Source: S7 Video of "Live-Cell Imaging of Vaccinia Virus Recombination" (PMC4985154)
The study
The authors use live confocal microscopy of infected monkey kidney cells (BSC-40) to follow vaccinia virus DNA and ask when genetic recombination yields a working fluorescent reporter gene, with the gene fragments placed in different arrangements.

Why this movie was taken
It tests fragments carried on one genome. Cells stably making EGFP-cro, a DNA-binding protein that labels nuclei and the cytoplasmic sites of viral DNA replication ("factories"), were infected at MOI 0.5 with pE/L-mCherry(dup). This virus carries two overlapping parts of an mCherry-cro gene (early-late promoter) separated by a drug-selection marker; recombination between them can restore the intact gene. The duplication is unstable, so the stock can also contain already recombined virus. mCherry-cro also binds DNA. Panels: left, GFPcro; middle, mCherry (both inverted greyscale, darker is brighter); right, merge (green EGFP-cro, red mCherry-cro). Printed clock in h:min, images every 5 min up to 10 h post-infection; 40x objective. The authors added arrows; no scale bar is visible in the frames supplied.

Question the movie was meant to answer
In which cells do factories and mCherry signal appear, when, where, and how strongly?

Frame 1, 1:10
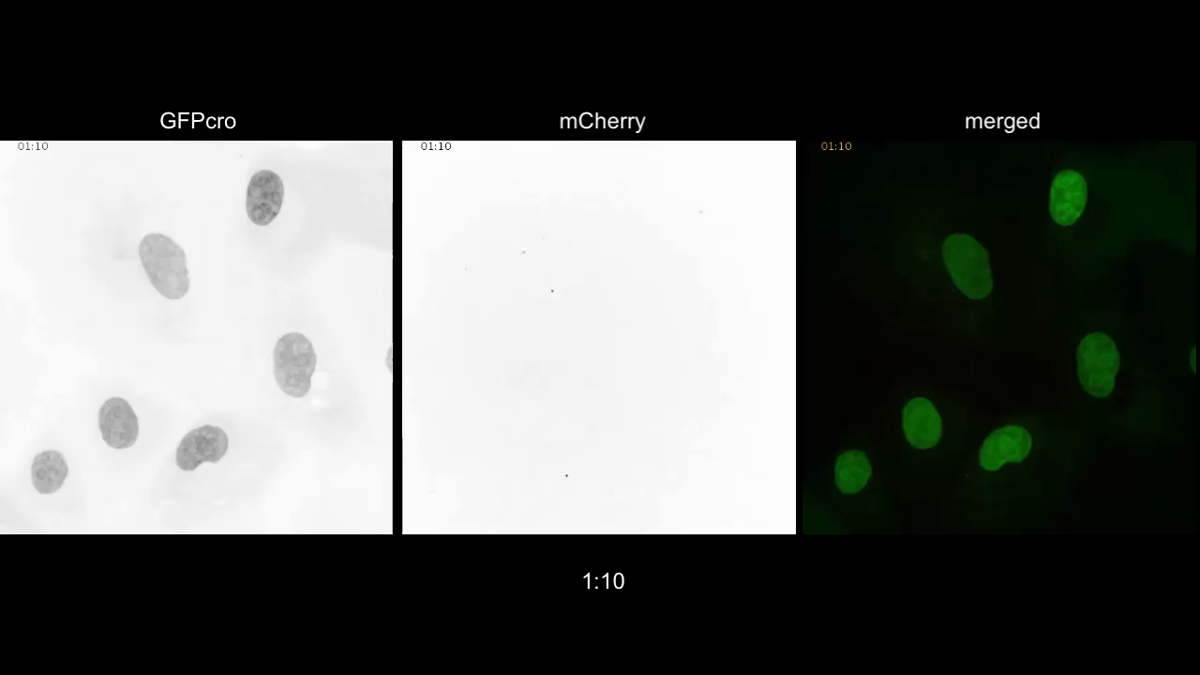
These BSC-40 cells make EGFP-cro, a DNA-binding protein that serves as a live DNA label. Vaccinia keeps its genome out of the nucleus: in other work, incoming cores transcribe early genes in the cytoplasm, then uncoat, and viral enzymes replicate the DNA in cytoplasmic factories, where recombination is closely tied to replication. Each parental genome here carries two overlapping, incomplete parts of mCherry-cro, so functional protein requires recombination across the overlap, either in this cell or earlier in the virus stock. Because the promoter is early-late, a genome that arrived already recombined could express mCherry before any factory forms, whereas a gene rebuilt here should light up only after replication starts. The order of factory and mCherry signals is therefore the key readout.

At 1:10 the cells show no sign of viral replication. EGFP-cro sits on host chromatin in six whole nuclei and one at the edge, mottled by paler patches that are probably nucleoli, and no distinct cytoplasmic body has recruited it. The mCherry channel has only isolated specks, with no nuclear or factory pattern. This does not show which cells are infected: at MOI 0.5, Poisson statistics predict about 40% would be, and incoming single genomes are probably too small to detect, while new mCherry needs time to mature.

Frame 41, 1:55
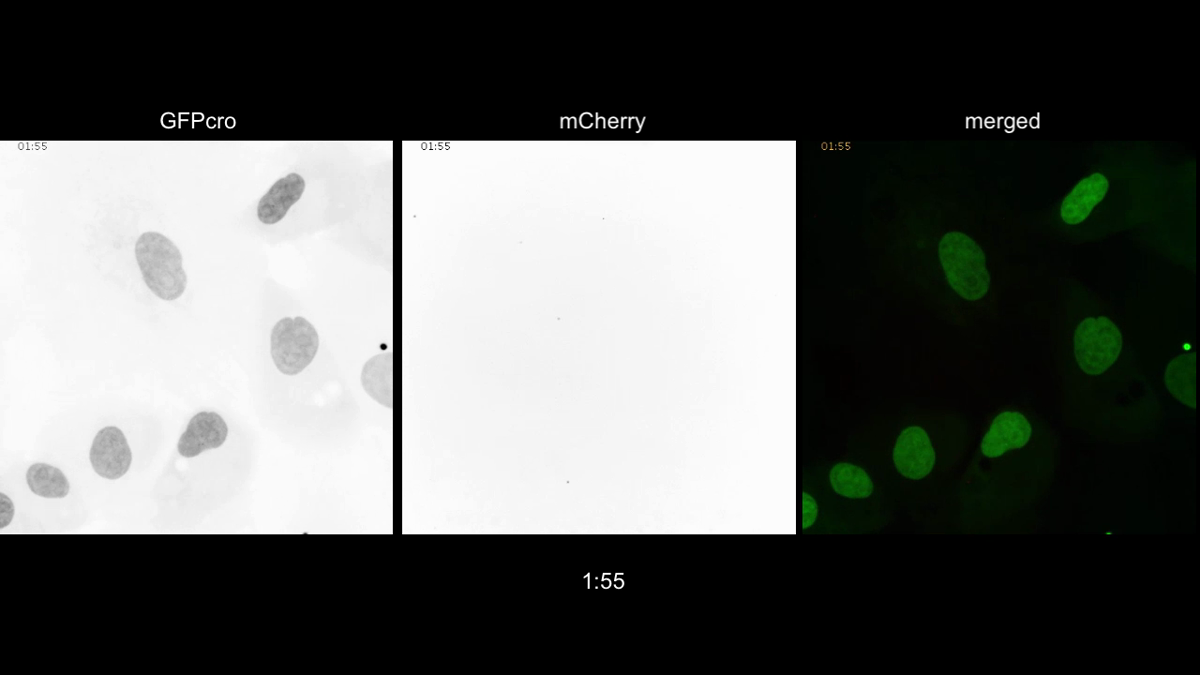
The cells still show no sign of viral DNA replication at 1:55. EGFP-cro remains concentrated on host chromatin, no factory has clearly formed beside any nucleus, and mCherry stays at background apart from tiny specks. Infected cells, if present here, are probably still in the early phase of gene expression and uncoating. The lack of mCherry does not yet rule out an already recombined genome, because new protein must accumulate and mature.

The host cells are moving and changing shape. The uppermost nucleus lengthens and tilts, while nuclei of neighbouring cells move into view at both sides. Vaccinia can stimulate contraction and motility early in infection, but uninfected cells also do this, so movement does not identify infection.

A compact, intensely EGFP-positive body came into view already formed near the right-hand nucleus. Its abrupt arrival and sharp, round form make an apoptotic fragment or micronucleus more likely than a new factory, though this is a guess.

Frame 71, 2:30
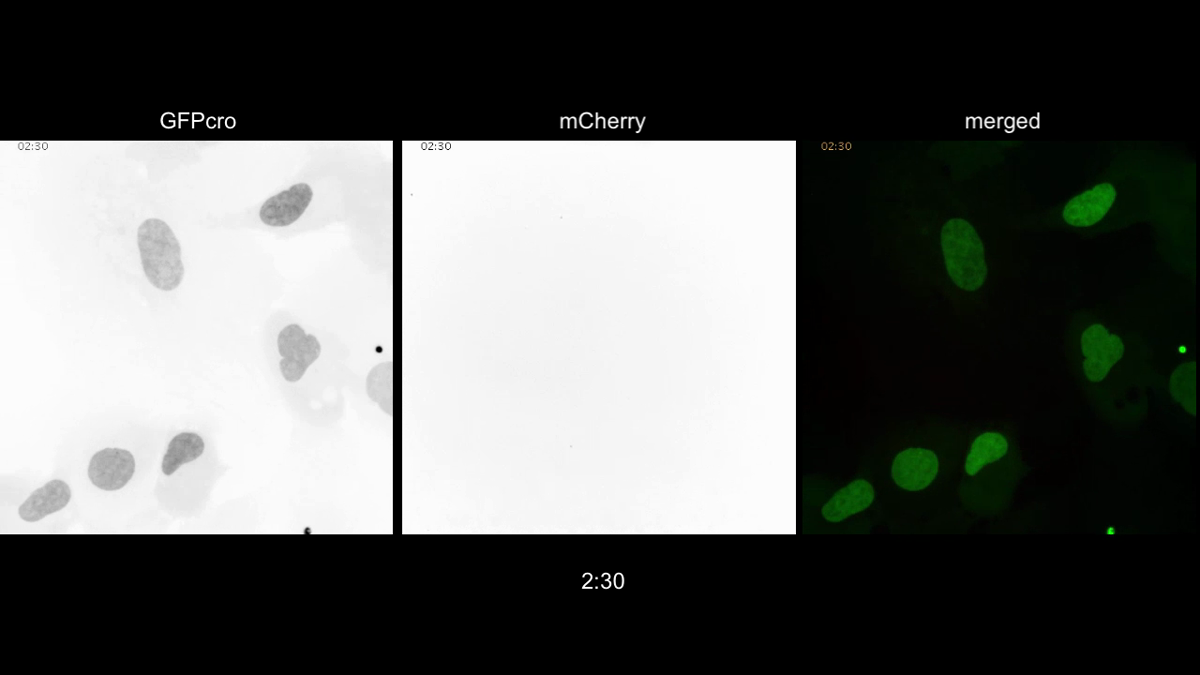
Viral replication is still not detectable at 2:30, but two cells are contracting. The lower cell with the indented nucleus draws in its cytoplasm, mostly by 2:15, and its nucleus narrows into a teardrop. The right-hand cell also pulls in, while its nucleus goes from oval with a shallow notch to clearly lobed. Changing cytoskeletal forces are probably squeezing these nuclei. The faint cytoplasmic EGFP-cro looks denser in both cells, probably because the cytoplasm is thicker; it has not gathered into a factory.

In HeLa cells, the early vaccinia protein F11 makes infected cells contract from about 2 h after infection: it blocks RhoD signalling, which frees RhoC to drive ROCK and myosin (PMC5425256). The timing here fits, so these two cells are candidates for infection, but ordinary migration could look the same, and the lower-left nucleus also elongates as it moves.

The compact EGFP-positive body stays small, round and about the same size, further favouring debris over a growing factory. mCherry remains at background, so there is no evidence yet of an intact gene being expressed.

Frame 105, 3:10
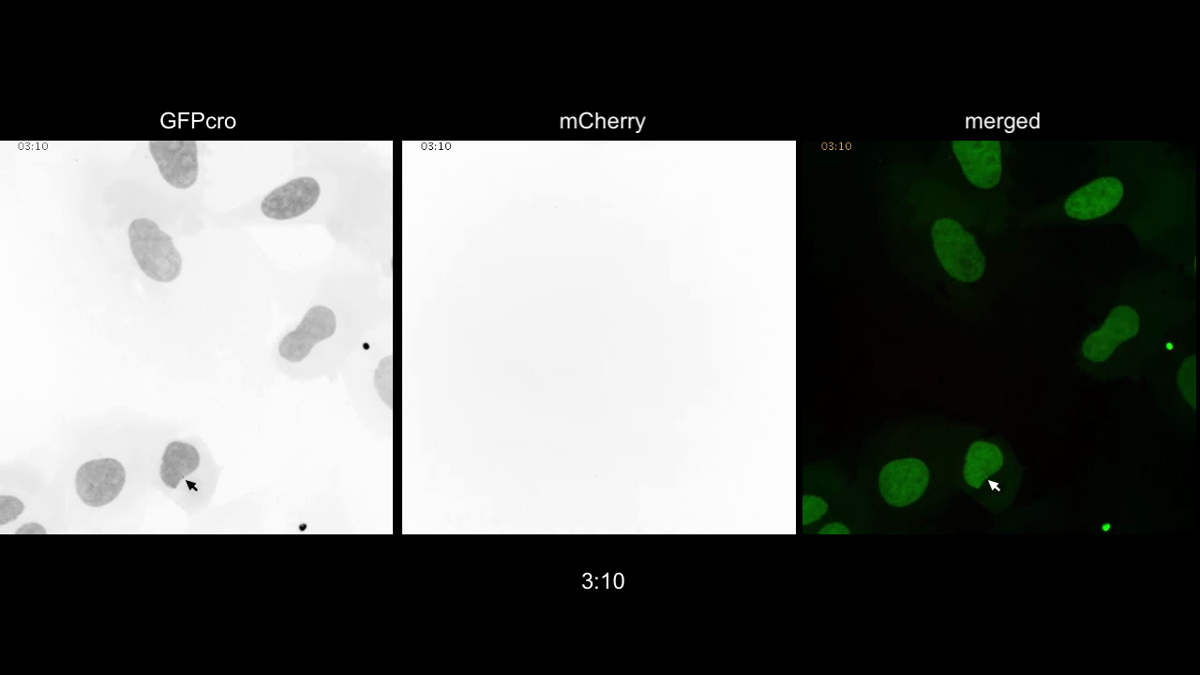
The lower cell that contracted earlier may now be starting viral DNA replication. At 3:10 the authors' arrow points to the edge of its nucleus, on the flattened side facing most of the cytoplasm. This is probably their first factory, a plausible place and time for one, but any EGFP-cro focus there is too small or faint for me to separate from the nucleus. If it is real, replicated viral DNA has just begun to recruit EGFP-cro, and the earlier contraction fits infection. The teardrop nucleus has also become broader and rounder, so the squeezing has eased. mCherry is still at background in this cell.

A different cell already makes a trace of mCherry-cro. Its nucleus migrates in from above, and by 3:10 carries an extremely faint mCherry haze that is absent from every other nucleus, including those with as much EGFP-cro, so it is not bleed-through. A tiny EGFP-cro punctum lies in its cytoplasm from about 3:05. Because mCherry needs time to mature, this cell probably began expressing the reporter before replication became visible, as expected for a genome that arrived already recombined.

The right-hand cell's nucleus changes from lobed to bean-shaped by about 2:50, then to a dumbbell by 3:10, as its denser cytoplasm spreads and fades. Its deformation is therefore dynamic, with no factory apparent.

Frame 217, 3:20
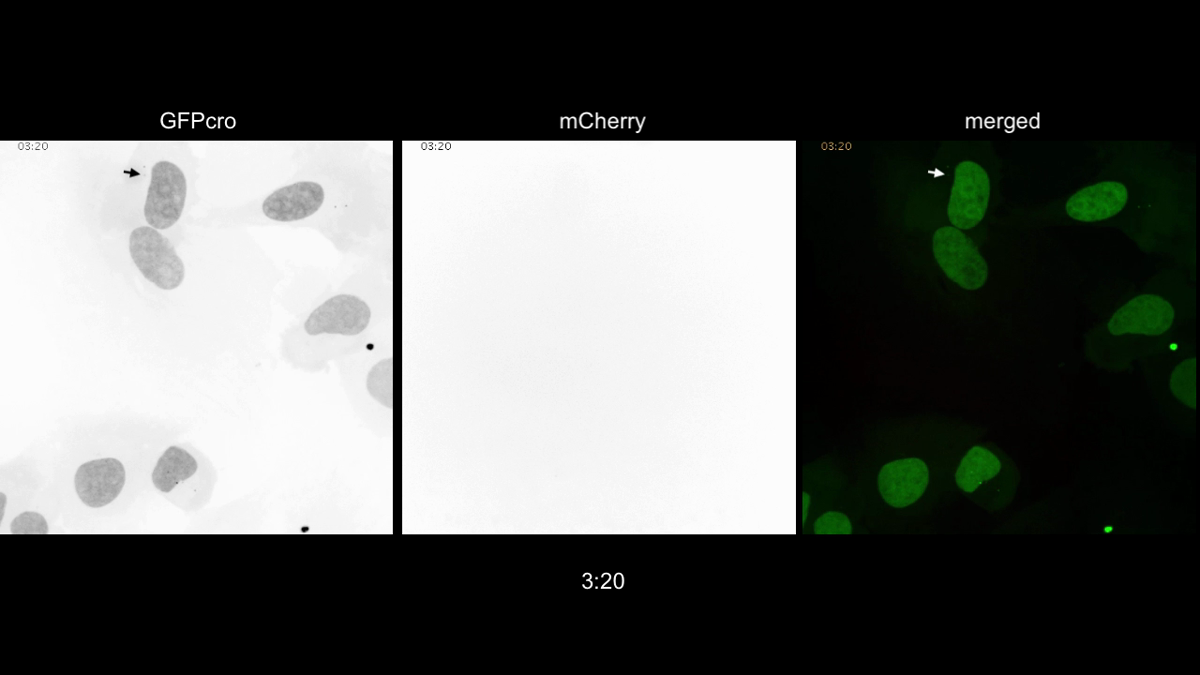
Viral DNA replication is probably beginning in at least two cells. In the uppermost cell, now fully in view, the authors' arrow marks tiny EGFP-cro puncta in the cytoplasm just beside the nucleus. At least one was already faintly visible at 3:10 and has travelled with the cell. In the lower cell marked earlier, a small dense focus now shows at the flattened nuclear edge, strengthening the previous note's tentative factory, and a fainter speck lies across its cytoplasm from 3:15. Newly copied genomes probably give EGFP-cro enough binding sites to stand out there. In other work, each factory starts from one infecting particle (PMC6964908).

The upper-right cell also gains two specks beyond its nucleus by 3:20, perhaps young factories, though unmarked and needing to persist and grow.

The cells differ in reporter expression from the outset. The very faint mCherry haze stays with the uppermost cell's nucleus as it moves, while the lower and upper-right cells are at background. Reporter and first puncta are thus both just detectable in the uppermost cell, which points to early expression from an intact input gene. In the study's intact-gene virus, nuclear haze likewise appears by about 3:00-3:10. In the other two cells, replication precedes any detectable expression.

The right-hand cell's dumbbell nucleus relaxes into a broad pear shape as it shifts away from its trailing cytoplasm, still without a factory.

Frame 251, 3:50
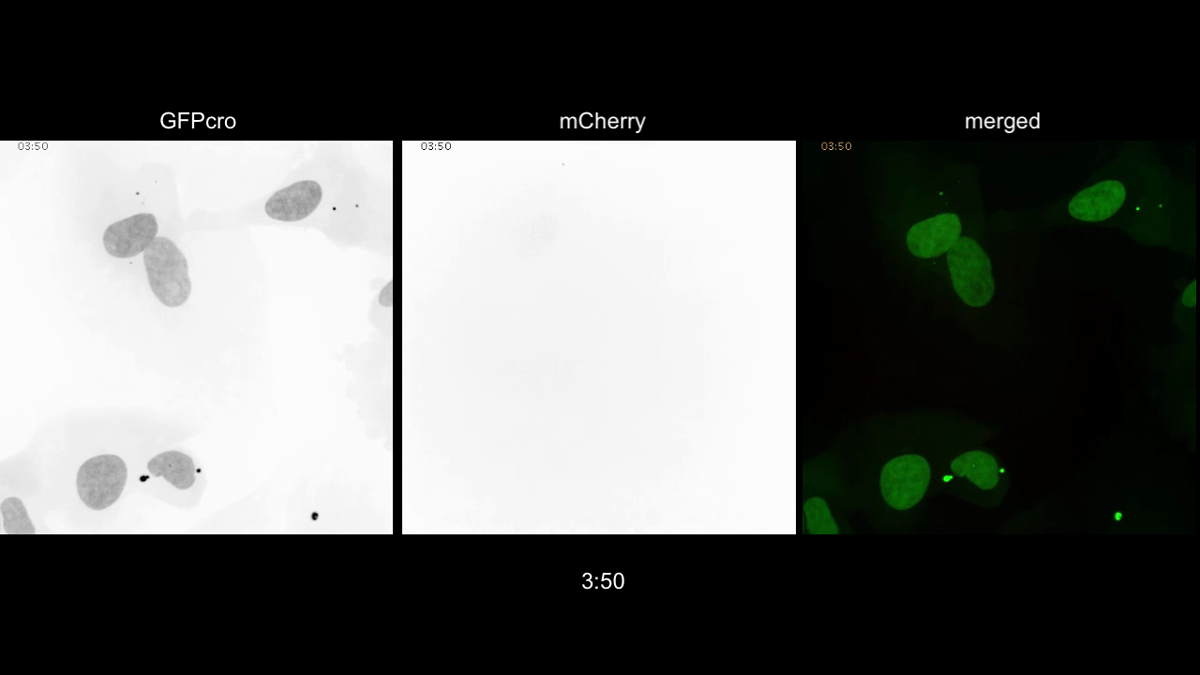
Viral DNA replication is now well supported in three cells. In the lower cell, the nuclear-edge focus separates from the nucleus by 3:30 and becomes intense by 3:50, as newly copied genomes add binding sites; a smaller focus beside it from about 3:35 gives the pair a lobed look. A third focus across the cytoplasm strengthens and ends up against the opposite nuclear edge. Three foci fit several infecting genomes, though one factory splitting isn't excluded. The upper-right cell's specks persist and brighten, supporting young factories. The uppermost cell's main punctum also grows, with a faint new one across its nucleus, which rotates and is briefly lobed.

The uppermost cell's mCherry haze persists and sharpens into the outline of its nucleus, as expected for mCherry-cro binding host chromatin. From about 3:30 a sharp mCherry speck also appears in its cytoplasm, away from the main EGFP-cro focus; faint EGFP-cro joins it from about 3:40, so it may be another small viral DNA focus, or a protein aggregate. Expression that was detectable along with the first puncta still favours an already recombined genome without proving it. The lower cell has the largest factory but no detectable mCherry, so replication alone hasn't yet produced detectable reporter. The right-hand cell migrates almost out of view without a factory.

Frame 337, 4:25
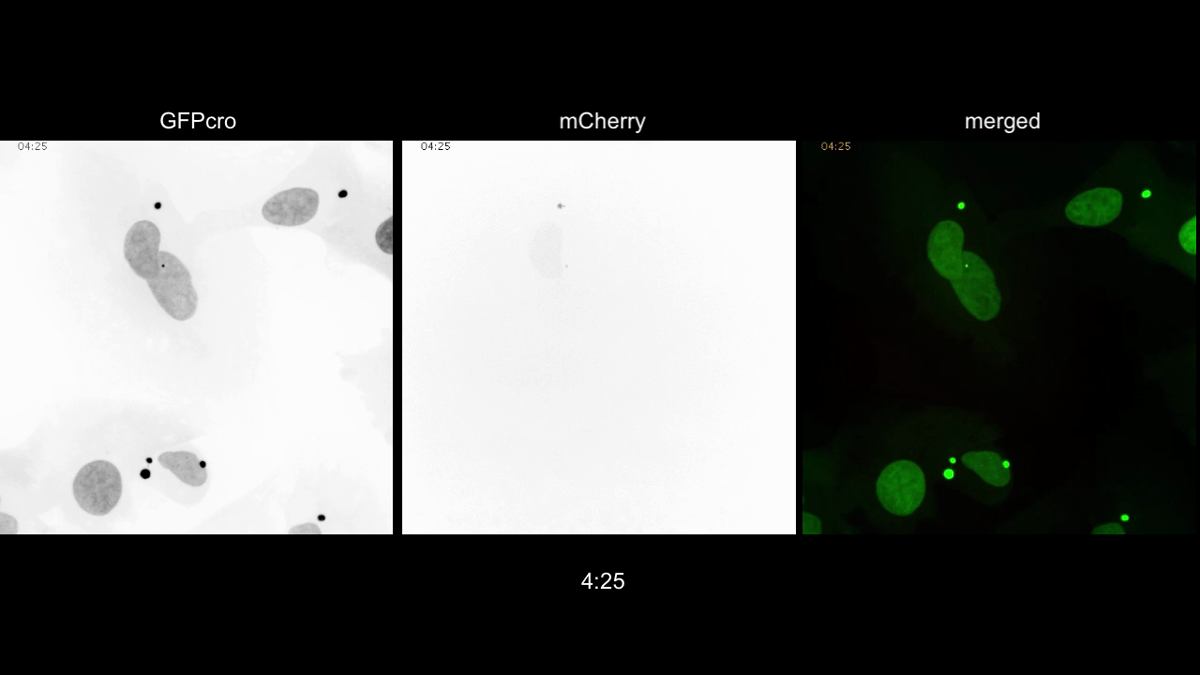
The uppermost cell now contains enough mCherry-cro to mark viral DNA. Signal is barely detectable at the factory the authors mark at 4:00, but by 4:25 it is a distinct spot over the enlarged EGFP-cro body, with a weaker speck at the small second focus. The nuclear haze has about doubled since 3:50. It is confined to this nucleus and absent from the overlapping one, so they probably belong to different cells. Its location shows where the protein binds DNA, not where recombination occurred. Expression that was detectable along with the first puncta, and now keeps rising, still favours an already recombined genome.

The lower cell's lobed factory resolves into two round bodies by 4:00. They then grow and move apart, while its third focus enlarges. Their brighter EGFP without mCherry rules out simple bleed-through and shows that abundant replication still hasn't produced detectable reporter. The upper-right cell's two foci draw together and become one larger body by about 4:10, probably fused, also without mCherry.

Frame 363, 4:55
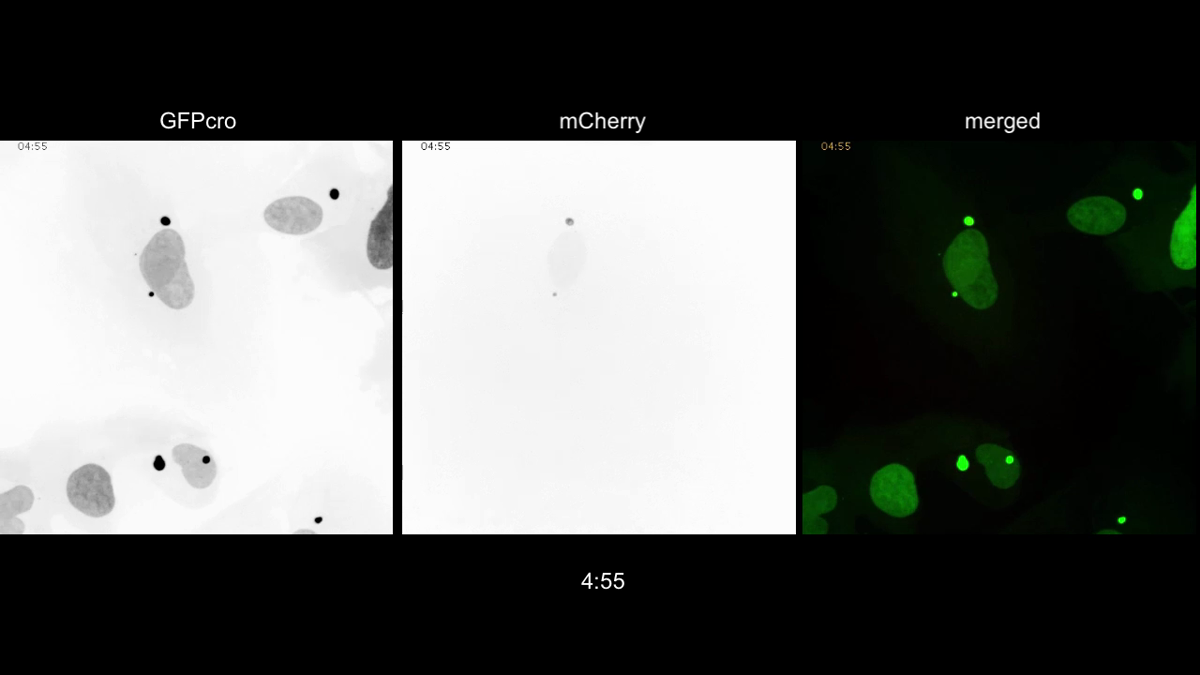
Two viral factories in the lower cell merge while the uppermost cell keeps accumulating mCherry-cro. In the lower cell, the smaller of the two separated EGFP-cro bodies moves in, touches the larger by about 4:35 and joins it as one pear-shaped body by 4:50, rounding further by 4:55. The third focus stays separate, now over the nucleus. In other work, membranes around factories can delay DNA mixing, so a shared outline need not mean mingled genomes. Fusion is not required here anyway: each parental genome carries both gene fragments. The lower cell still shows no mCherry, so neither extensive replication nor fusion has yet yielded detectable reporter.

In the uppermost cell, the main factory enlarges and its mCherry strengthens. The second focus crosses the overlapping nuclei to the opposite side, gaining both signals and supporting a second growing factory. The nuclear haze stays faint, probably because replicated viral DNA is concentrating the available mCherry-cro. The upper-right cell's factory also remains mCherry-negative.

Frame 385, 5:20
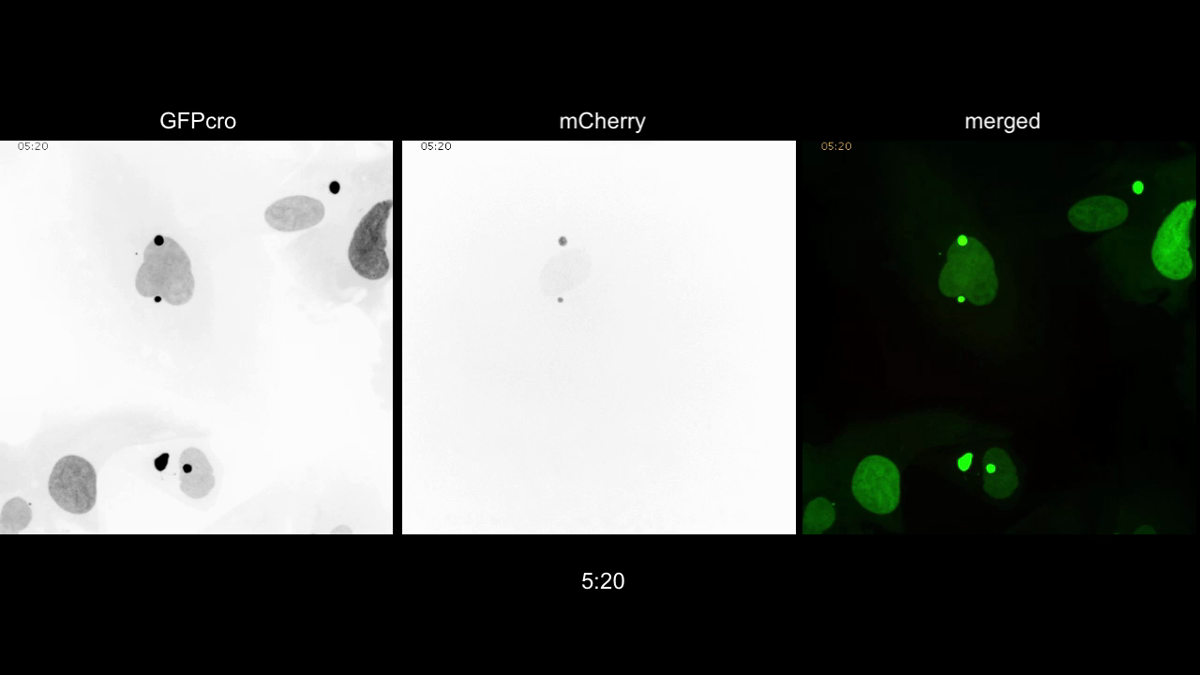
Viral factories keep growing and are being drawn close around the nuclei, while mCherry-cro still accumulates in only one cell. In the uppermost cell, the main factory closes its gap to the nucleus and overlaps its edge by 5:15. The second factory enlarges and slides into the cleft between the overlapping nuclei. mCherry strengthens modestly at both factories while the nuclear haze stays faint. Because mCherry-cro can spread through a shared cytoplasm, labelling of both does not mean both contain an intact gene.

In the lower cell, the third factory crosses the face of the nucleus, mostly between 5:00 and 5:10, and now lies on the side facing the merged factory. The nucleus also turns and rounds, so cytoskeletal transport and nuclear rotation could both contribute. The merged body becomes elongated and angular, suggesting it is deformable, but it doesn't divide or contact the third factory. About two hours after replication became apparent, this cell still lacks detectable mCherry, as does the upper-right cell with its slightly larger factory.

